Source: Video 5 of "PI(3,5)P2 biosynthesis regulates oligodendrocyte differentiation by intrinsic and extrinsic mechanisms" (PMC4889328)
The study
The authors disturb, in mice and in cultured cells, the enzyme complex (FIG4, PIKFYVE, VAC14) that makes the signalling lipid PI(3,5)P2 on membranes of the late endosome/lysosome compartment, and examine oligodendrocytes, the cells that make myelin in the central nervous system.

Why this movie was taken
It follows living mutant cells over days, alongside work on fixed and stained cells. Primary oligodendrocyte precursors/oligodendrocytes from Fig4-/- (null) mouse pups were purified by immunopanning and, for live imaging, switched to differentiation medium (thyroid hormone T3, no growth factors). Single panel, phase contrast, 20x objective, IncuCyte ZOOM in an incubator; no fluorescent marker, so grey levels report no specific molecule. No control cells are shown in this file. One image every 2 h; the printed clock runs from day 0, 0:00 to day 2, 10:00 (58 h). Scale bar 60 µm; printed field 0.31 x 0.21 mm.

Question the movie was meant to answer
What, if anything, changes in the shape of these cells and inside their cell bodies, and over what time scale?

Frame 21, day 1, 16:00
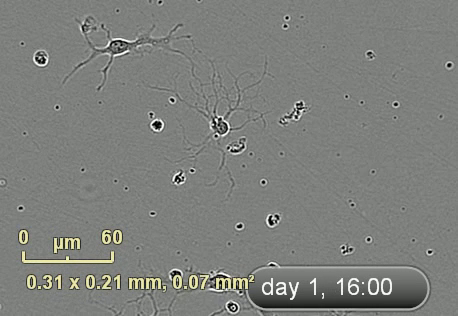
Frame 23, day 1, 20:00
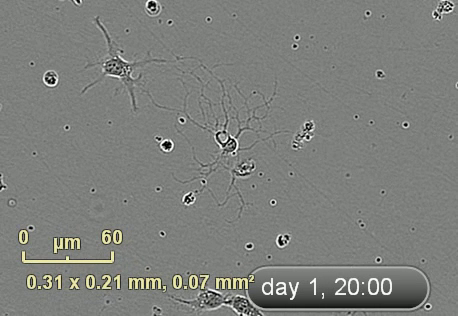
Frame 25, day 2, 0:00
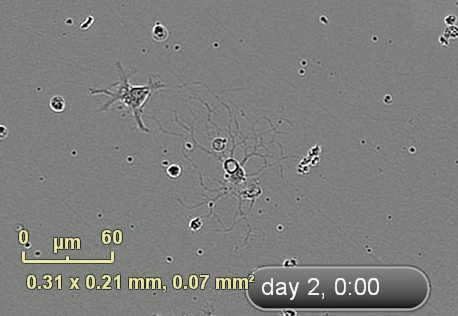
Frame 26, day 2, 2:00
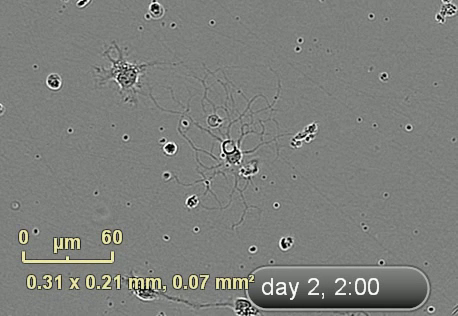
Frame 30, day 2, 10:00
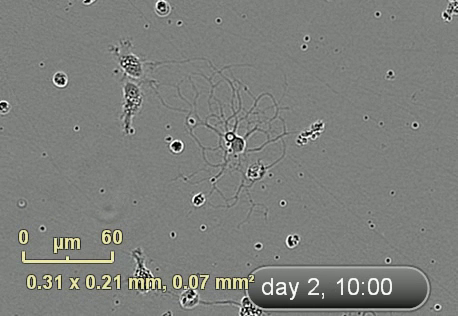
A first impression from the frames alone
One large vacuole forms within one 2 h interval, plateaus for about 8-10 h, then collapses to a small stable remnant. Seen: no clear large lumen at day 1, 16:00; a lumen of about 6 µm at 18:00; about 6.5 µm until day 2, 2:00; about 3.5-4 µm from 6:00 to the end, with the arbor intact. Established: loss of FIG4 lowers PI(3,5)P2 in other cells and late endosomes/lysosomes swell. Inference: the steps suit discrete events (fusion or fluid influx, then fission, exocytosis or fluid loss) better than slow accumulation. Partial collapse would mean that mutant cells keep a way to remove vacuole volume, and that fixed-cell counts miss cells whose vacuoles come and go.

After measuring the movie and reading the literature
One large vacuole appears, then partly shrinks
In one living mouse oligodendrocyte that lacks FIG4, a single clear body, most likely a vacuole about 6 µm wide inside, appeared within two hours, stayed large for at least ten hours, then shrank mostly within one two-hour step to a remnant about half as wide; the paper already says this movie shows vacuoles that appear and disappear within hours.

Untested first: this is one unmarked body in one of about four attached cells, sampled every 2 h in one plane with no control cells. What it is made of, whether it depends on FIG4 loss, and how it grows and shrinks cannot be tested here.

Oligodendrocytes without FIG4 make too little PI(3,5)P2, and their late endosomes and lysosomes swell. The question was whether one vacuole really forms quickly, holds its size and partly collapses.

Seen: at day 1, 16:00 the stationary branched cell has no large clear body. At 18:00 one is present with a lumen 5.7 µm wide. It reaches 6.7 µm, is 5.8 µm at day 2, 4:00, and 3.5 µm at 6:00, staying at 3.4-3.8 µm to 10:00. A second method agrees on the course. Debris nearby and field sharpness do not follow it, so focus is an unlikely cause. The last file frame is a duplicate. The arbor stays intact. A whole-field search finds no second large ring in attached cells.

The first reader's numbers hold. The stepwise reading does not follow: the sampling allows either a sudden event or a smooth change over one to two hours, and there is a small rise and fall around the plateau. The drop at 4:00-6:00 removes 68-79% of the volume if the body is a sphere.

Evidence against my reading also stands. Rings of the same size lie on floating or rounded bodies early in the movie. The dark bodies at the pole before the vacuole match free beads in size, so they do not show vesicles gathering to fuse. Two attempts to measure the soma, to exclude a bleb, were inconclusive. The volume fits the paper's large MAG-filled vesicles only if the lumen, not the rim, is measured. I still favour a swollen endolysosomal vacuole, at about 75%, because it keeps its place and round shape for 16 h with processes leaving around it, and marked cells in the paper show such vacuoles.

The paper already reports the event: the legend of this video says vacuoles appear and disappear within hours, n = 3, and the text gives 12 h while most are stable for days. None of the figures viewed plots size against time. Elsewhere, vacuoles caused by PIKfyve inhibition resolve over hours once the drug is removed. What is left is the size trace and the remnant of one vacuole, which is ordinary detail. The suggestion that mutant cells keep a way to remove vacuole volume is reasonable but unproven.

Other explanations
Plasma-membrane bleb (about 14%): for, it bulges beside the soma and has no marker. Against, 16 h lifetime and processes around it. Tests inconclusive: silhouette 195-367 µm2; soma circle fits unstable, several including the vacuole; those that look sound give 10.1 µm at frame 21, 9.9 at 22 and 9.7 at 28, i.e. no shrinkage on appearance or swelling on collapse, but 11.6 at 19.
Ring-shaped debris resting on the cell (about 7%, raised): for, rings of the same size occur on floating or rounded bodies in frames 1-10, and another lies on the arbor at frames 25-26. Against, it stays with the soma through 16 h and shrinks in place. The frame 25-26 body is present while the vacuole is full size, so it is not its expelled content.
Focus change (under 5%): debris and sharpness are steady; no z-stack.
Exchange for a different small vacuole between frames 27 and 28 (about 10-15% within the vacuole reading): not excluded.
Not specific to FIG4 loss: not testable without control cells; control OLs also show MOG+ rings of a few µm (Figure 8-figure supplement 4).

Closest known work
Nearest: PMC4889328 (source, opened): this same movie and the same claim on an hours scale. Left as new: only a size trace for one vacuole, and that it left a remnant for the last three frames (4 h).
PMC10803372 (opened): vacuoles caused by PIKfyve inhibition collapse after washout, most cells normal within 8 h; same hours scale, but the enzyme is restored there.
PMC8610251 (opened): lysosome coalescence under apilimod reverses more than 3 h after removal; enzyme restored.
PMC10328317 (opened): FIG4-null vacuoles phase-lucent and LAMP2+, swelling depends on ClC-7; no time course in the passages read.

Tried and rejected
Ellipse fit locked on to the wrong border; replaced by a closed-path trace and ray method. Enclosed-lumen area unreliable with a broken rim. Silhouette and soma circle fit failed to decide bleb against vacuole. Dark bodies as vesicle precursors: withdrawn, same size as free beads. Search for a second such vacuole: none in attached cells. Focus change rejected.

